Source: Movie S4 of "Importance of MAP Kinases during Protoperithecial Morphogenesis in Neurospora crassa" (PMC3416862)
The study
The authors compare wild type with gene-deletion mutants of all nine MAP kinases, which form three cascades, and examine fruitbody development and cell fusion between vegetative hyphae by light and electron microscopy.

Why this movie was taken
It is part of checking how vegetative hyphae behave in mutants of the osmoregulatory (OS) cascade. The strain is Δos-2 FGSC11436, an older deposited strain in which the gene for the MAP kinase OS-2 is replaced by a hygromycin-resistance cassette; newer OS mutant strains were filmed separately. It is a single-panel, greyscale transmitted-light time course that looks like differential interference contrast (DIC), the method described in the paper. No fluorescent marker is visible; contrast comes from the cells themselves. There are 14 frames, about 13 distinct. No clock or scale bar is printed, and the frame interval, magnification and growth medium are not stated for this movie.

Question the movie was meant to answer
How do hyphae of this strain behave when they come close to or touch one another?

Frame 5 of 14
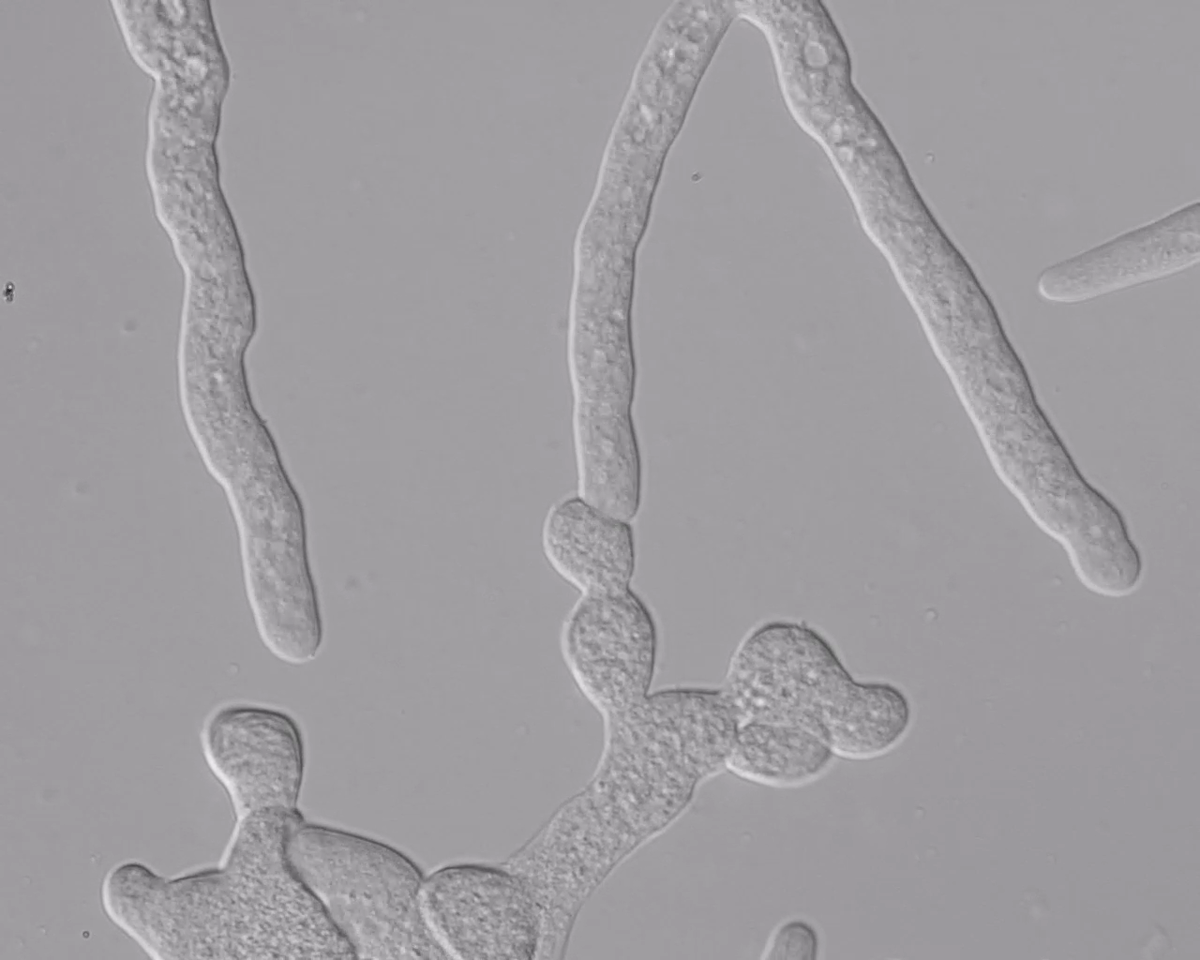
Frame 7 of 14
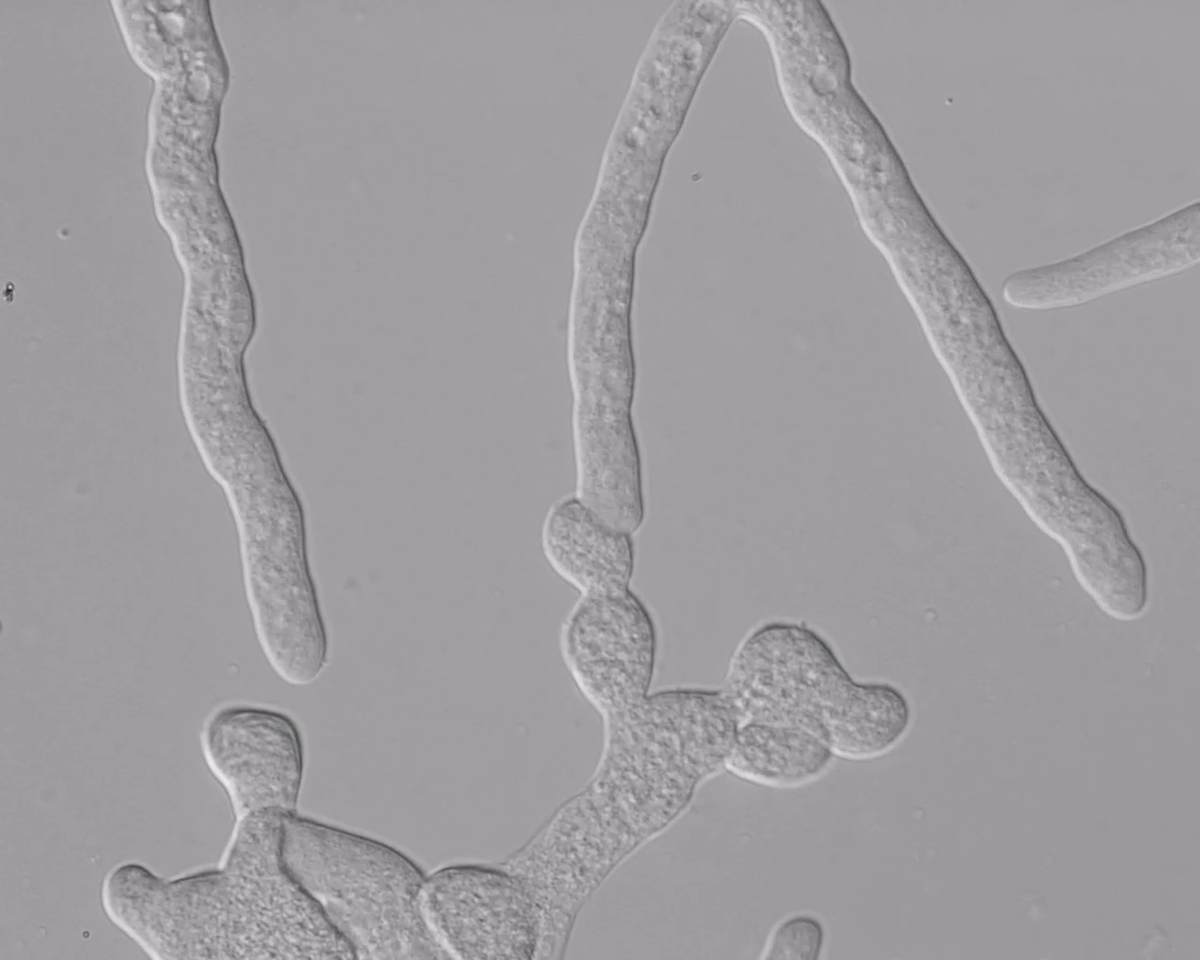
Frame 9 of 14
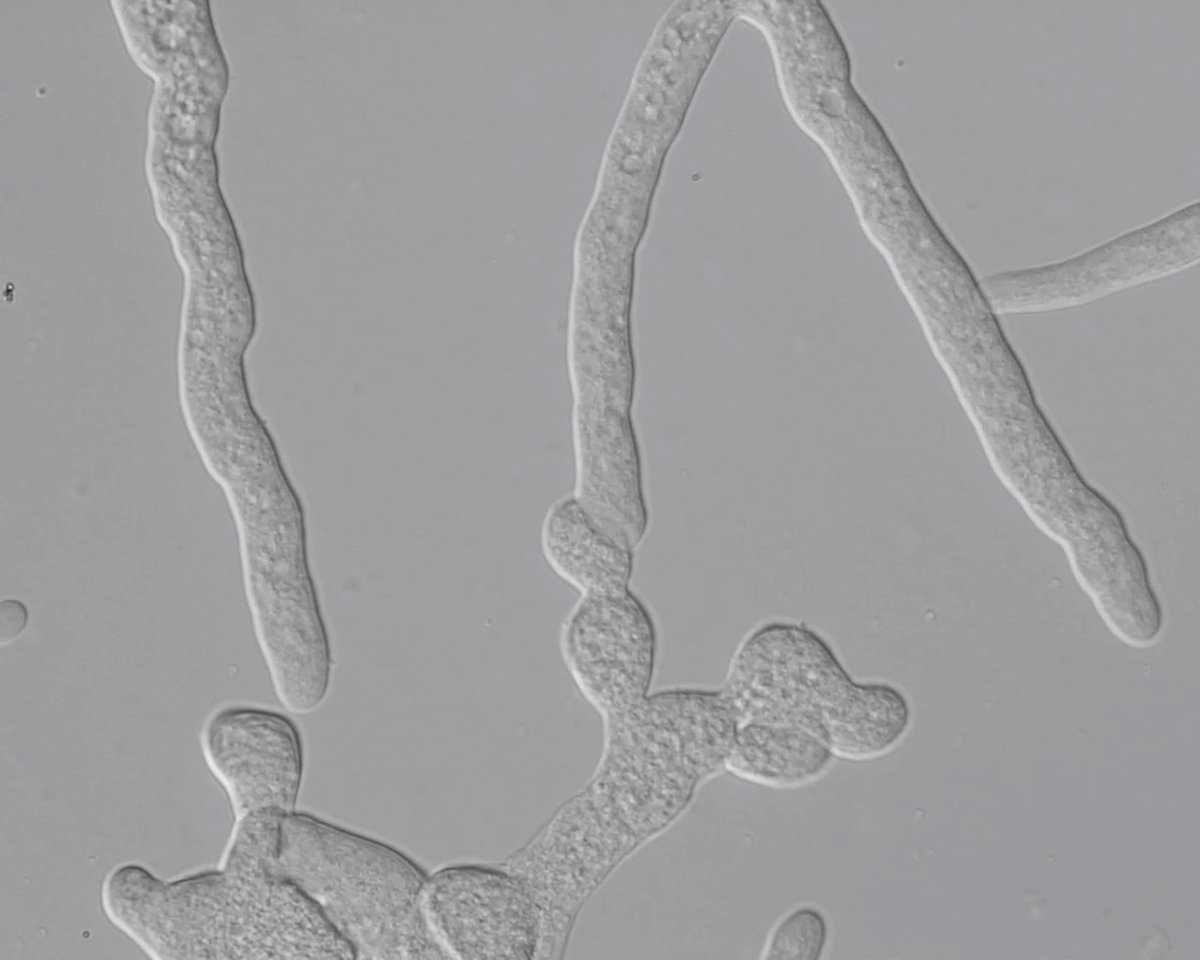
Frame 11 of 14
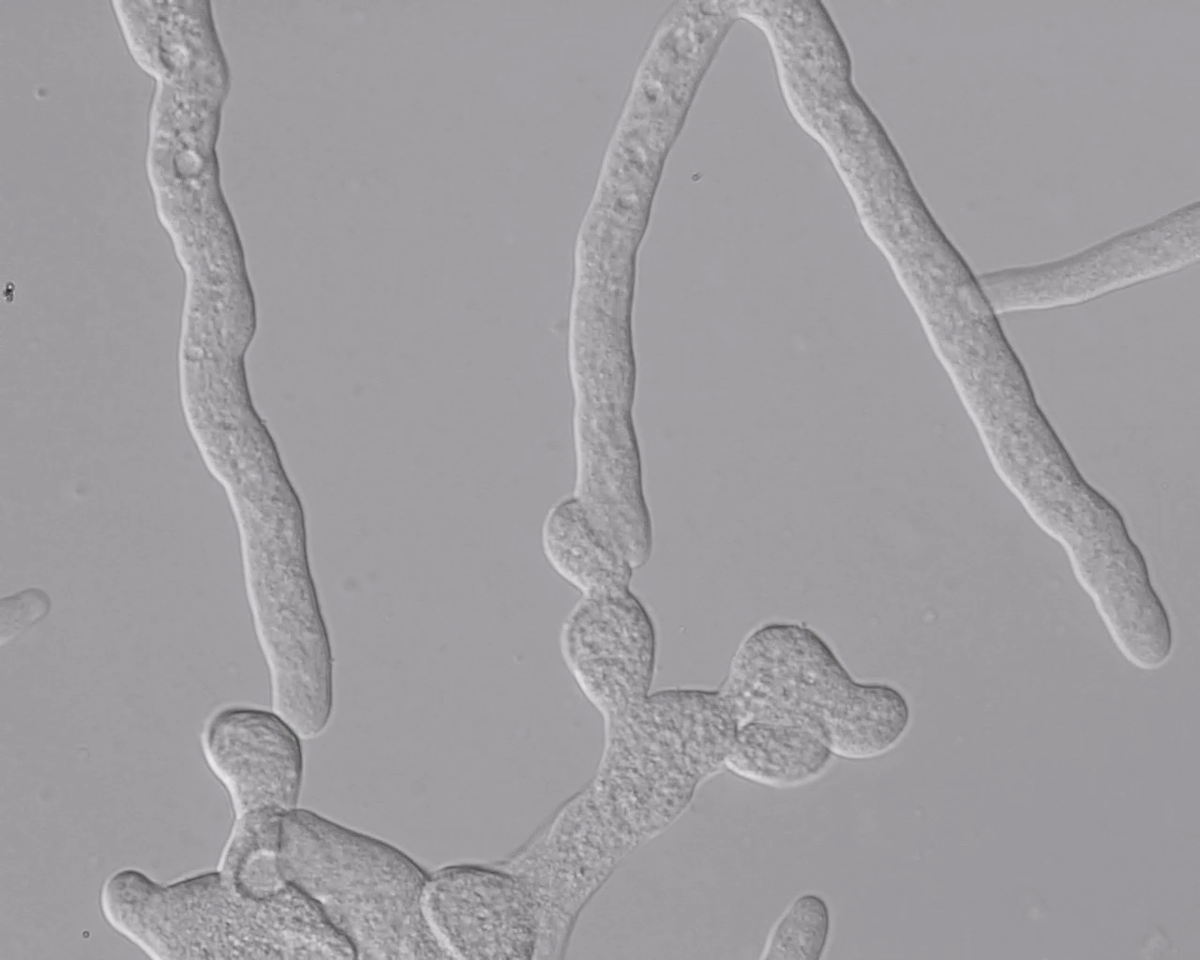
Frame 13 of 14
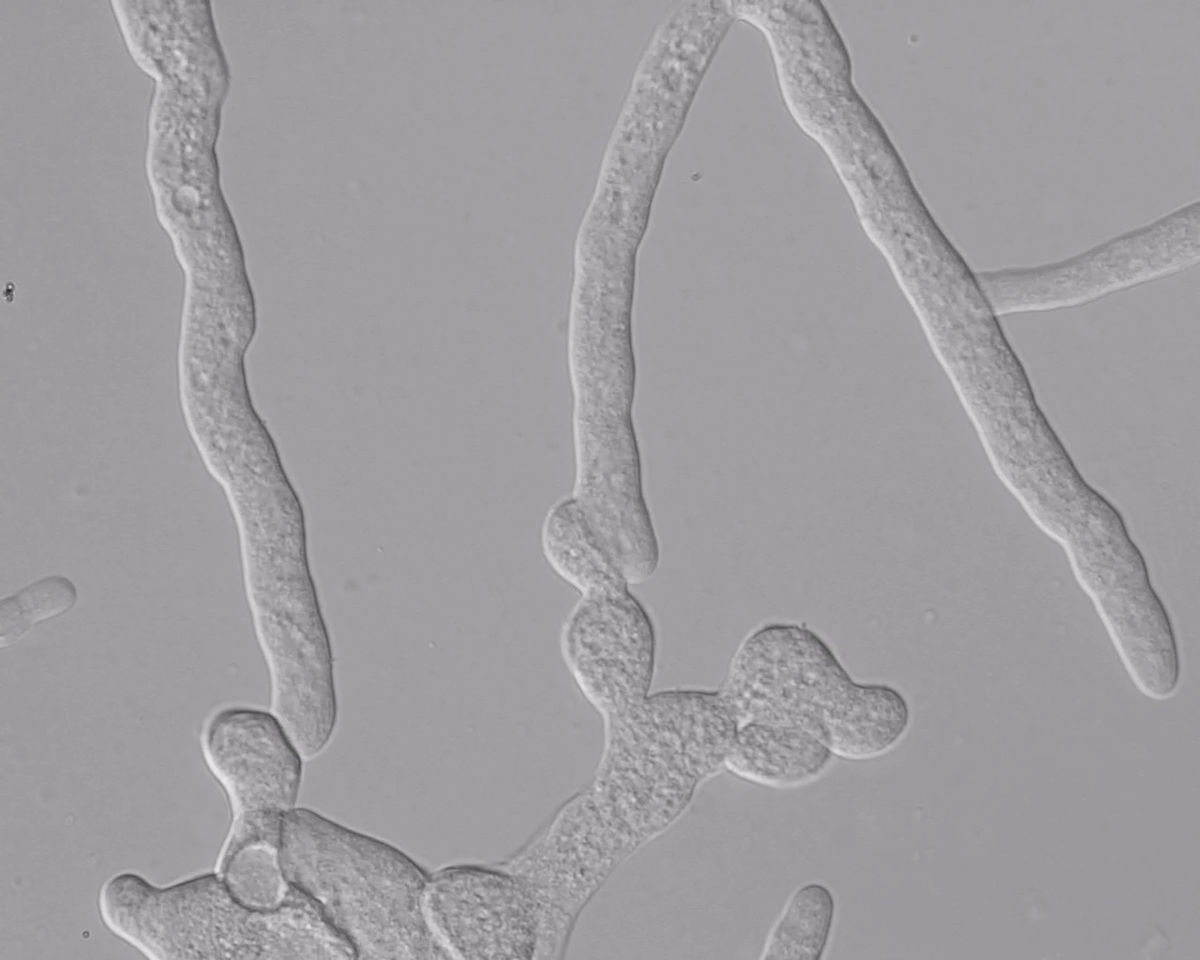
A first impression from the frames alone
A smooth rounded body enters the granular stalk from the neighbouring lobe: candidate intrahyphal outgrowth. Seen: the lobe's leading corner reaches the stalk's neck by frames 7-8, their shared boundary breaks in frame 9, a small rounded profile appears at the break in frame 10, and it enlarges to about a hypha's width by frame 13. It stays joined to the lobe boundary and has the lobe's smooth interior. Known: filamentous fungi can grow a new tip through or past a septum into a damaged or dead neighbouring compartment (intrahyphal hyphae). Inference: a live compartment may be colonising an inactive one in its own system, which neither the background nor the fusion question covers. A tip growing above or below the stalk, a bulging septum and a vacuole remain alternatives.

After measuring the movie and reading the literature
A live fungal cell pushes into motionless neighbour
Seen once: next to a swollen Neurospora cell whose contents do not move, a smooth living-looking cell's boundary opens and a round body swells at the gap to about a hypha's width, shoving the motionless contents aside; whether it grows truly inside that cell is untested.

This is one event in one movie, and the tests that would settle it, a z-stack and wall or membrane dyes, do not exist. Two tests I could run, contrast polarity and displaced contents, turned out not to be decisive, because a hypha riding over another motionless bulb from outside gives weaker versions of both.

What is seen is still clear. The swollen bulbs and stalks are not behaving like living cytoplasm: their fine texture is almost unchanged from frame to frame (mostly 0.90-0.99), and both swollen systems are picked out as frozen. The exception in the left cluster is the smooth lobe, whose contents move as in the hyphae. That the frozen stalk is dead is inferred.

The lobe's front presses into the stalk during frames 1-8, moves about 32 px and stalls. In frame 9 a gap of about 20 px opens in the boundary. In frame 10 a ringed body sits at the gap, and its radius rises from 21 to about 31 px by frame 13, close to one hypha's width. Granules above it were still in step 8-9 and then move up by 1.1, 2.8, 3.6 and 4.0 px per frame; those on the left go left by up to 4.8 px; the bulb stays put. The stalk's outer wall also shifts outward by about 4 px and the stub edge by 9 px. Adding volume inside the compartment would do this. The outside-hypha control moved granules too, but to one side only.

I favour early intrahyphal outgrowth (0.55), ahead of an outside tip denting the stalk (0.20), a wall-less hernia (0.18) and a vacuole, which shares the contrast polarity (0.05). Against my reading: the body stays nearly spherical and slows, its right contour looks complete, and its interior is smoother and, in the last step, steadier (0.61) than the lobe. The lobe's origin is off-screen, so it may be a separate hypha.

No other movie tests it: none of the three DIC movies contains a motionless cell. The paper uses this movie only to show hyphae ignoring one another; its figures of this strain do not show the event. Its Figure 6 legend reports extensive hyphal lysis in OS mutants, so dead cells are expected.

Intrahyphal hyphae are known from electron microscopy in swollen hyphae of a Colletotrichum mutant and in a Cryphonectria MAP kinase mutant. What remains new is a single live view of a probable entry step. Cause, and any link to os-2 or the fusion defect, is untested.

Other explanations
1) Tip outside the stalk wall, above or below, denting a soft dead cell: ~0.20 (raised). For: in the one control, a hypha over the right bulb gives a similar reversed edge and shifts its granules by a median 4-6 px, maximum 9-13 px, over frames 4-13. Against: control motion is to one side (down-left) while here granules part up and left around the body; the body starts at the gap; ordinary crossings in Fig S3A show both cells through each other. A search for the old stalk texture under the body was not informative (0.58, control 0.56, null 0.47).
2) Wall-less hernia of the lobe through a tear: ~0.18. For: narrow gap, near-spherical, slowing. Against: nothing decisive.
3) Vacuole in the stalk: ~0.05. For: hyphal vacuoles share the polarity, smooth interior. Against: stalk motionless, arises where the boundary opened; visible hyphal vacuoles look much smaller.
4) Intact septum bulging: ~0.02. Against: boundary above and below stays straight; body is wider than the gap.
Drift or splicing: excluded.

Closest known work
PMC5641377 (opened), nearest: Colletotrichum higginsianum ChMfs1 insertion mutant has intra-hyphal hyphae inside balloon-shaped hyphae, by TEM with distinct walls. Same: growth within swollen cells of a mutant. Differs: fixed sections, other fungus, wall proven, no entry step.
PMC5567307 (opened): Cryphonectria parasitica CpSlt2 MAP kinase null has intrahyphal hyphae, outer cell with less electron-dense material. Same: MAP kinase mutant. Differs: wall-integrity cascade, static TEM.
PMC2694278 (not opened; listed): cites septal plugging in damaged Neurospora hyphae; context only.
Left as new: one live view of a probable entry step, in Neurospora. No such recording was found; older literature is poorly covered by this search.

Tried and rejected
Drift or splicing: rejected. Reversed DIC contrast as proof of being inside: rejected (control). Granule displacement as proof of being inside: weakened, because the outside-hypha control also displaces granules. Texture match under the body: uninformative. Automatic tracking of the left and side tips failed (constant values) and is not used. Other movies as negative controls: not a test, no motionless cells in 3 of 3. The first reader's 'lobe of its own system' is not shown; the lobe alone is live and its base is off-screen.

